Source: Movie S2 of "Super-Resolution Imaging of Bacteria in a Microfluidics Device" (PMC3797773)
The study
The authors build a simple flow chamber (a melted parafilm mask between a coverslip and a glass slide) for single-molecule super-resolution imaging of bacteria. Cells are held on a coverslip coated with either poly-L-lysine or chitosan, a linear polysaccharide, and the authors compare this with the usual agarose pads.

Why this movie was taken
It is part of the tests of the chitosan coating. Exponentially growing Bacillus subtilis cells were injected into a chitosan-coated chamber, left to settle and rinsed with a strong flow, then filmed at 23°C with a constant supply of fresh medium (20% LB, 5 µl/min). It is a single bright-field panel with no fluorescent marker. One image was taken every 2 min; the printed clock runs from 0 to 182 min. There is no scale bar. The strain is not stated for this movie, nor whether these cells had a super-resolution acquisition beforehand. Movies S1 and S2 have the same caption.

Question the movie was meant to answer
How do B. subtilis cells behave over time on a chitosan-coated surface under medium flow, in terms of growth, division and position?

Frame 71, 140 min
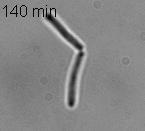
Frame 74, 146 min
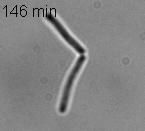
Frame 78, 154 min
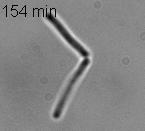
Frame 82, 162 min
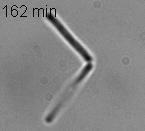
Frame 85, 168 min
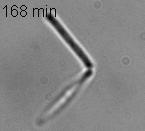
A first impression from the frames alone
The anchored sister straightens just as the other sister gives way, suggesting mechanical force passes through the uncut septal wall. Seen: from about 138-140 min the sister nearest the clock carries a slight mid-length bend, still clear at 154-156 min. Between 156 and 160 min the other sister swings and fades out of focus, and the anchored sister is almost straight by 160-162 min. Inference: her inner pole was pushing a stuck sister sideways, so the hinge loaded her like a beam. Release of the sister's chitosan contacts then let her spring back. The notes report both bends relaxing but do not link this to the release. If correct, a partly cleaved septum transmits enough force to bend a turgid neighbour, and the bend could serve as a gauge of adhesion strength. It is a single coincidence in time and may be chance.

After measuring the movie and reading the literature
A stuck bacterium straightens as its sister peels
In one pair of sister bacteria joined end to end on a sticky surface, the sister that stayed stuck straightened over about twelve minutes as the other peeled off, but two comparison pairs do not bear out the idea that the sister's push had bent it.

When a rod-shaped bacterium divides on a sticky surface, its daughters can stay joined end to end. If both are stuck and both grow, each should push on the other. The first reader proposed that such a push had bent the anchored daughter, and that she sprang straight when her sister let go.

The bend and its loss are real in this one pair. Her two halves differ in direction by 6-7° at 136-156 min and are in line at 166 min, with negligible drift. Straightening begins at about 153 min and takes 12 min, so it is not a spring-back. Her sister changes first, relaxing from about 143 min and lifting at mid-body from about 150. Growth of 19% would have removed only about a sixth of the curvature.

The cause is much less secure. A push predicts that the surviving cell bends away from her sister. Both cells of this pair fit, but both survivors in Movie S1 bend the opposite way, so the prediction holds in 1 of 3 pairs. Release predicts prompt straightening: it follows in 2 of 3 events. In Movie S1 one survivor loses its 6.6° bend within 6 min of its sister's disappearance; another is unchanged at release (14.8° and 14.7°), relaxes slowly and bends again alone. The undivided mother here bent to 10.9° and lost 4.9° in 8 min with no sister, although a septum was forming. A cell's own surface contacts can therefore bend and unbend her.

The best evidence that the joint carries load comes later. Once the peeled sister is swept round while still attached, the anchored cell bends the opposite way, reaching about 16° at 182 min, partly as a kink at her own new division site. This was seen once. It suggests a pull through a physical link; it says nothing about whether the septal wall is cut, and nothing about a push.

I therefore give about even odds that unloading by the peeling sister was the main reason this cell straightened. No force was measured, and use of the bend as an adhesion gauge is not supported.

The source paper reports that one daughter tends to detach while the other remains, and Fig. 3E shows bent pairs without comment. The nearest paper opened already shows that adhered E. coli daughters growing toward each other build stress and reposition abruptly; adhesion also makes growing filaments buckle. What remains new is the order of events in one B. subtilis pair and one reversed bend.

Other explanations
1. A's own surface contacts set and release her shape, and the timing with B is chance or indirect (about 35% as main cause). FOR: the mother bent and partly straightened alone (1 of 1 undivided cell measured); a Movie S1 survivor kept its bend on release and bent again alone; Movie S1 survivors have the wrong bend sign for a push. AGAINST: B changes 10 min before A; complete loss of the bend.

2. Torque or pull through the joint rather than push. FOR: sign in both Movie S1 pairs; reverse bend at 178-182 min. AGAINST: wrong sign for this pair before 158 min. Still force through the joint, but not the first reader's mechanism.

3. Growth-driven straightening of a set bend (about 10%). FOR: slow; Movie S1 pair 1 relaxes slowly. AGAINST: too fast for dilution alone; wall remodelling untested.

4. Tracing, drift or focus artefact, including tilt of A. Drift and noise are far too small and A looks sharp along her length. Under 5%.

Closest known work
PMC5856753 (opened): nearest. In E. coli, daughters stuck at their old poles elongate toward each other, which favours a buckling instability and rapid repositioning; one daughter was ablated by laser and adhesion force was measured. Same: adhesion plus growth loads a sister pair. Differs: species, and the passages read give no curvature of one sister against release of the other.

PMC6274349 (opened): growing E. coli filaments buckle when adhesion stops their ends slipping. Same principle without sisters; also supports rival 1.

PMC3879274 (opened): E. coli filaments bent by flow; non-growing cells recover, a growing cell straightens only a little. No linked pair.

PMC3498271 (abstract only): daughter cells on agar rearrange by balanced interactions.

Left as new: the order of events in one B. subtilis pair and the reversed bend in one cell.

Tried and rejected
Does A begin before B moves? No. Is growth dilution enough? No. Drift and noise? Too small. Does straightening always follow release? No, 2 of 3. Is the survivor always bent in the push direction? No, 1 of 3. Of the released or swept partners, B bends in the push direction, Movie S1 pair 1's partner does so slightly (+0.2 to +1.2 px), and pair 2's is near zero or slightly so (-0.2 to +0.8 px). Do cells without a sister keep their shape? No, the mother's bend fell by up to 4.9° in 8 min (1 of 45 windows reached 4°). B's far part cannot be traced from 160 min (out of focus), and those values were not used. Frames 74-77 of the last Movie S1 survivor failed segmentation.

